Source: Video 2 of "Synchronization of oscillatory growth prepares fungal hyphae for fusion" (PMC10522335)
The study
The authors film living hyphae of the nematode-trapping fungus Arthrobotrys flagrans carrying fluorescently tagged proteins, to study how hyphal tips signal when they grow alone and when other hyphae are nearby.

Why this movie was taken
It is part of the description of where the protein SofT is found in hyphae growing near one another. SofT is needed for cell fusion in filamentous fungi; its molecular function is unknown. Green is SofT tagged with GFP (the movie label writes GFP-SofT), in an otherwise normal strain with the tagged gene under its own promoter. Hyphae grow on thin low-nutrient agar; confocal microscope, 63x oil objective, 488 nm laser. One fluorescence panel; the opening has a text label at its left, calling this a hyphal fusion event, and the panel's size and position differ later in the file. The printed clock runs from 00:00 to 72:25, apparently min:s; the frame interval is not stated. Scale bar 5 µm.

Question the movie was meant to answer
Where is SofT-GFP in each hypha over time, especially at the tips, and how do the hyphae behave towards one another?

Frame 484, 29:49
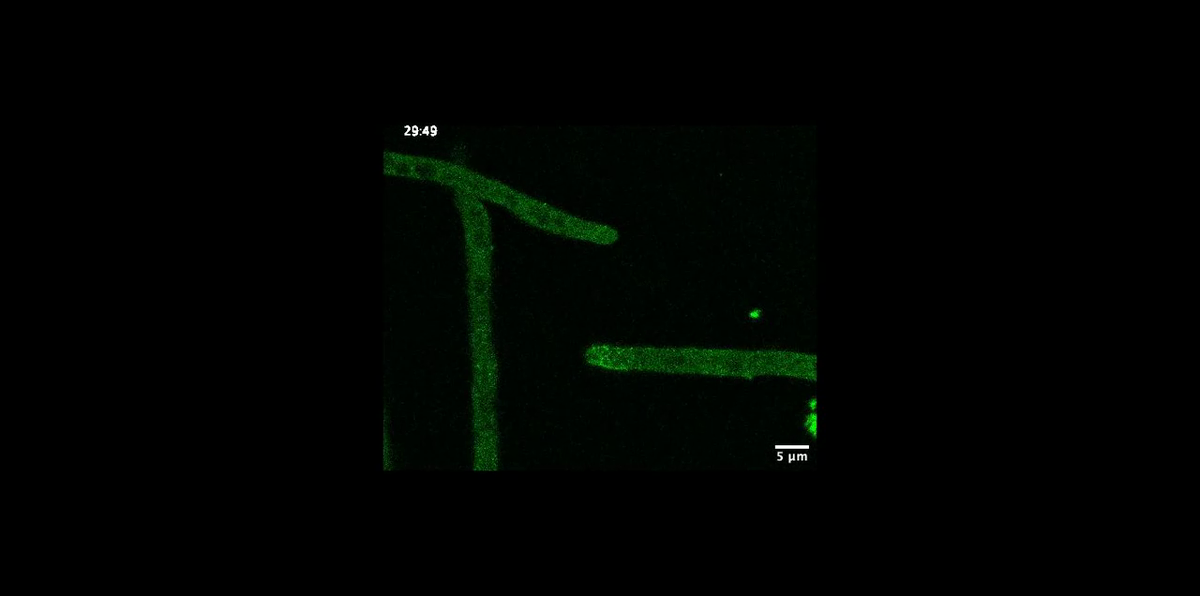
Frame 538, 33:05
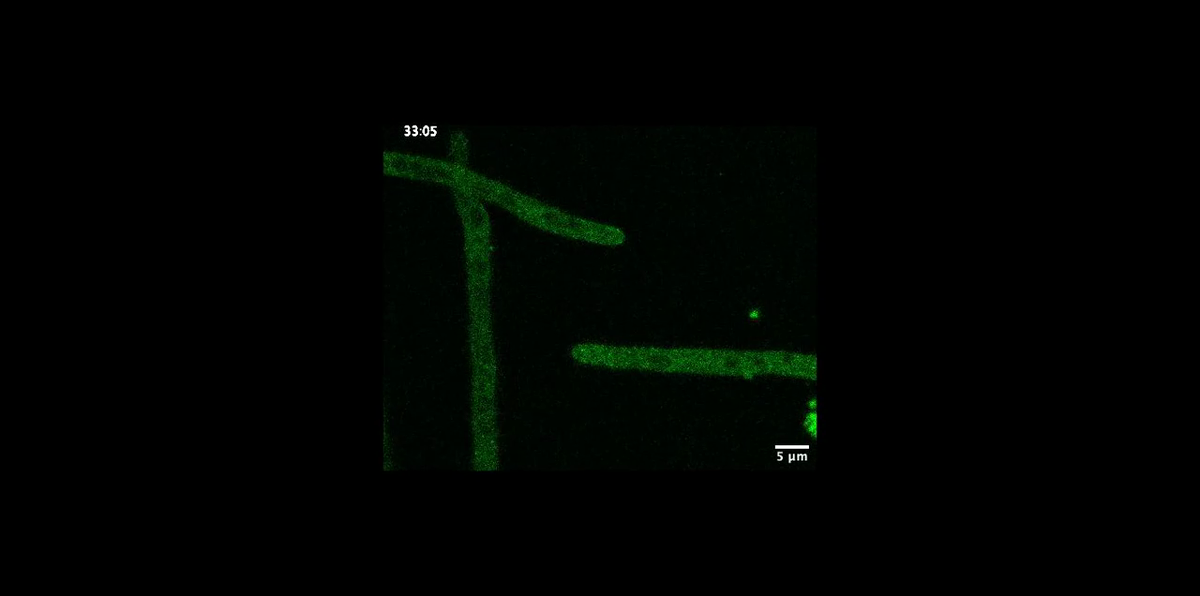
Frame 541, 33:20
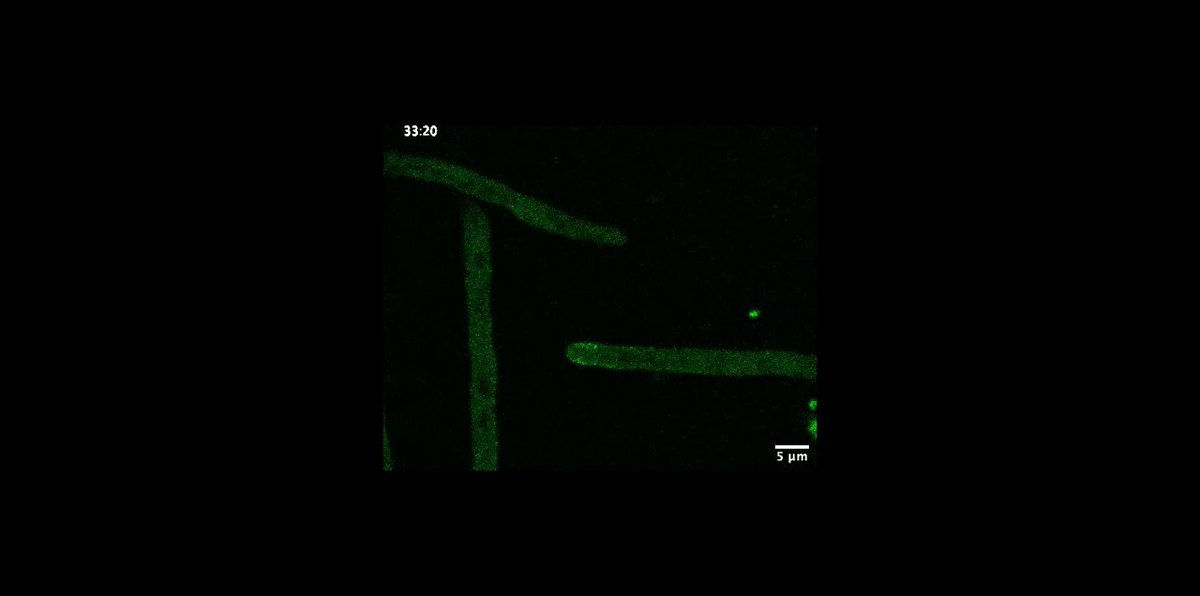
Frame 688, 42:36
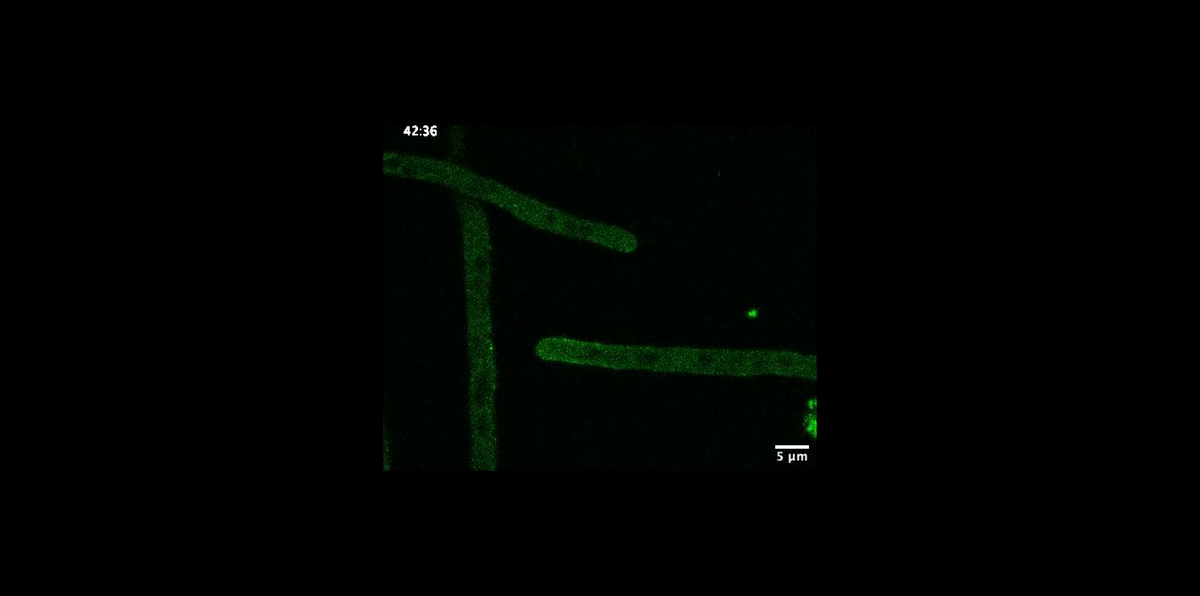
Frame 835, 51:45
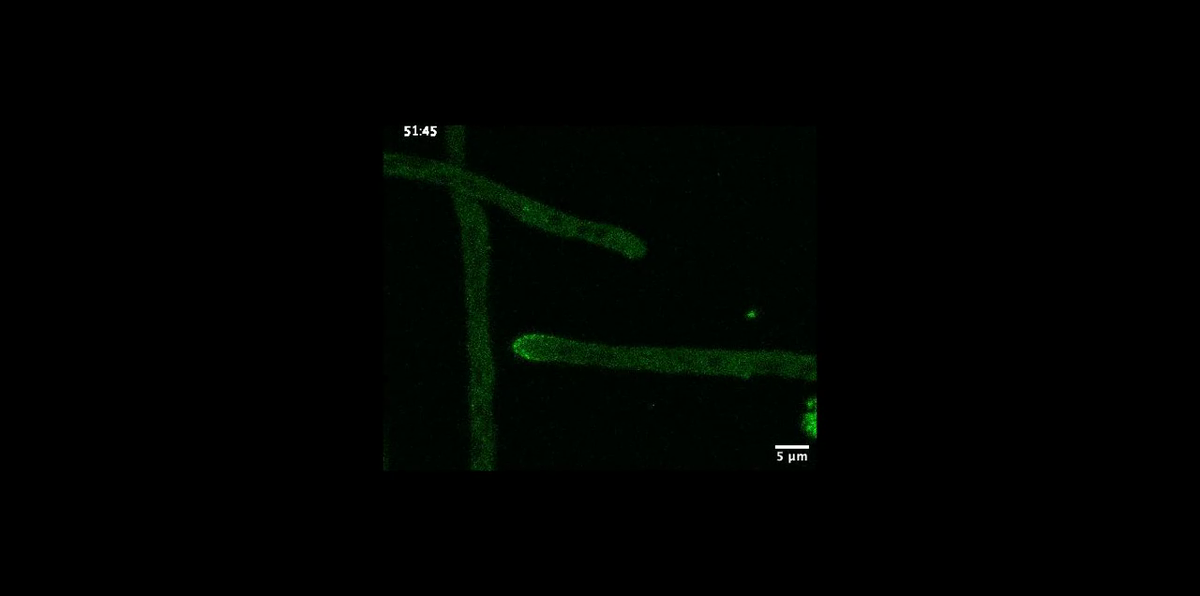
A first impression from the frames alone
The unfused upper tip keeps near-antiphase with the right-hand tip for about five cycles, then slips. The notes call the upper tip independent, but their own peak times suggest a relation. Upper-tip peaks (34:27, 36:42, 38:57, 41:05) follow right-hand tip peaks (33:27, 35:34, 37:50, 39:57) by 60, 68, 67 and 68 s, about half of a cycle near 2.1-2.2 min. They follow the lower flank's first faint pulses (34:12, 36:27, 38:42, 40:35) by only 15-30 s. From 42:05 the lag behind the right-hand tip grows (75 s, 83 s, about 90 s) as that tip and the flank pair more strongly. Inference: a three-cell state may come first, with two neighbours answering one sender, and the flank then captures the sender. The simpler alternative is two free clocks of nearly equal period, which would hold phase this long by chance.

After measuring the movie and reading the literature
Two tip clocks look linked, but probably aren't
In one movie, two neighbouring fungal tips flash a signalling protein in near-alternation for five beats, but two separate clocks of similar period are enough to explain it, and the alternation is lost as one of them speeds up near a third hypha.

Hyphal tips of Arthrobotrys recruit SofT to the tip cortex in pulses even when alone, and tips preparing to fuse pulse alternately. The first reader noticed that a bystander, the upper tip, also seemed to alternate with the right-hand tip before losing step, and suggested a three-way conversation. The decisive test, removing one hypha or scoring more triplets, cannot be run here: four other movies showed no triplet.

The timing is real, in 5 of 13 upper-tip beats in this one movie. I measured rim over cytoplasm at every image, 7.5 s apart. From 34 to 43 min the upper tip follows the right-hand tip by 61, 81, 68, 75 and 85 s; afterwards the phase scatters. The first of the five is faint and was entered by eye.

Coupling is not needed. All 13 upper beats fit one clock of 133.5 s. Fitting only the 8 beats after 45 min and running the clock backwards lands within 3-12 s of the five 'coupled' beats. The right-hand tip held about 130 s before and during the window. Random starting phases cluster as tightly in 44% of draws.

Several measurements are less kind to this reading. The lag drifts by 4.1 +/- 2.6 s a cycle: that matches free clocks (3.7) but does not exclude a constant lag. The back-predictions all err in the same direction. The correlation between tips is 0.50 in the window and lower later. The upper tip's spectral period is 139-140 s at 44-57 min against 133 s before, though beat fits show no change. Its beats are somewhat more regular early. Right-tip peaks depend on the measure. A weak pull remains possible.

The slip coincides with the right-hand tip's period falling from 126 to 114 and 107 s as it nears the lower hypha, whose facing flank beats at 113-116 s. That pairing is the positive control: correlation 0.72, against 0.35 earlier, when the opposite flank gave 0.30. That pairing causes the speed-up is inferred.

The window opens just after a seam at 33:12, where the right-hand tip jumps 0.7 um and its interval is only 80 s, so phase cannot be carried across it.

The paper shows these hyphae in Figure 1-supplement 1b without discussing the upper tip's pulses, yet supplies the explanation: lone tips 137 +/- 17 s, dialogue 104 +/- 28 s, independence at distance, antiphase when close. What is new is only the timing of one bystander.

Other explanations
1. Three-cell coupling, both neighbours answering R (about 10%). For: five consecutive near-half-cycle lags, R-to-U correlation 0.50, slightly more regular U beats, early spectral periods similar for R (126), flank (129) and U (133 s). Against: U's early beats are predicted from later beats with no relation to R; no detectable R period change; U-R tip distance is 18-20 um and rising, against 10 falling to 6 um between R and the lower hypha; early flank response not above the opposite flank. 2. Release of U when the flank captures R (about 3%). For: the 139-140 s spectral value at 44-57 min. Against: beat fits show no change. 3. Seam or focus artefact making the antiphase (about 5%). For: the window starts just after the seam, where R's interval is 80 s and its tip jumps 4.8 px while U's does not, so a refocus or clock gap is possible. Against: pulses are rim-localised relative to the same hypha's cytoplasm and continue for 28 min.

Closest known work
Nearest: PMC10522335 (opened, source): tips oscillate alone and become antiphasic on approach; same movie, but no timing for the upper tip and pairs only in what I read. PMC13075794 (opened, passages): Neurospora EOP-1 oscillates in isolated germlings and becomes coordinated with a partner; different organism and protein; in the passages read, no three separate cells. PMC6455062 (opened, passages): review of pairwise ping-pong signalling. PMC4238974 (abstract opening only): MAK-2 and SOFT out of phase in Neurospora. Goryachev 2012, the model, known only as cited; not opened. Left as new: only the beat times of one bystander tip beside a fusing pair. Searches for three-cell coupling found none.

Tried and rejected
Seam or repeated frames as source of the pulses. Early flank-to-upper-tip link. Near-constant lag as proof of coupling: with 6-8 s jitter per beat, four lags within 20 s occur in 40-75% of uncoupled runs and somewhere in 13 beats in at least 95%; the measured lags span 20 s (first four) and 24 s (all five). Linear drift as proof against coupling: not decisive, zero slope is not excluded. Upper-tip peak at 62.93 min left out, as it lies across the second seam (interval 103 s). Video 5 kymograph failed and was not used.

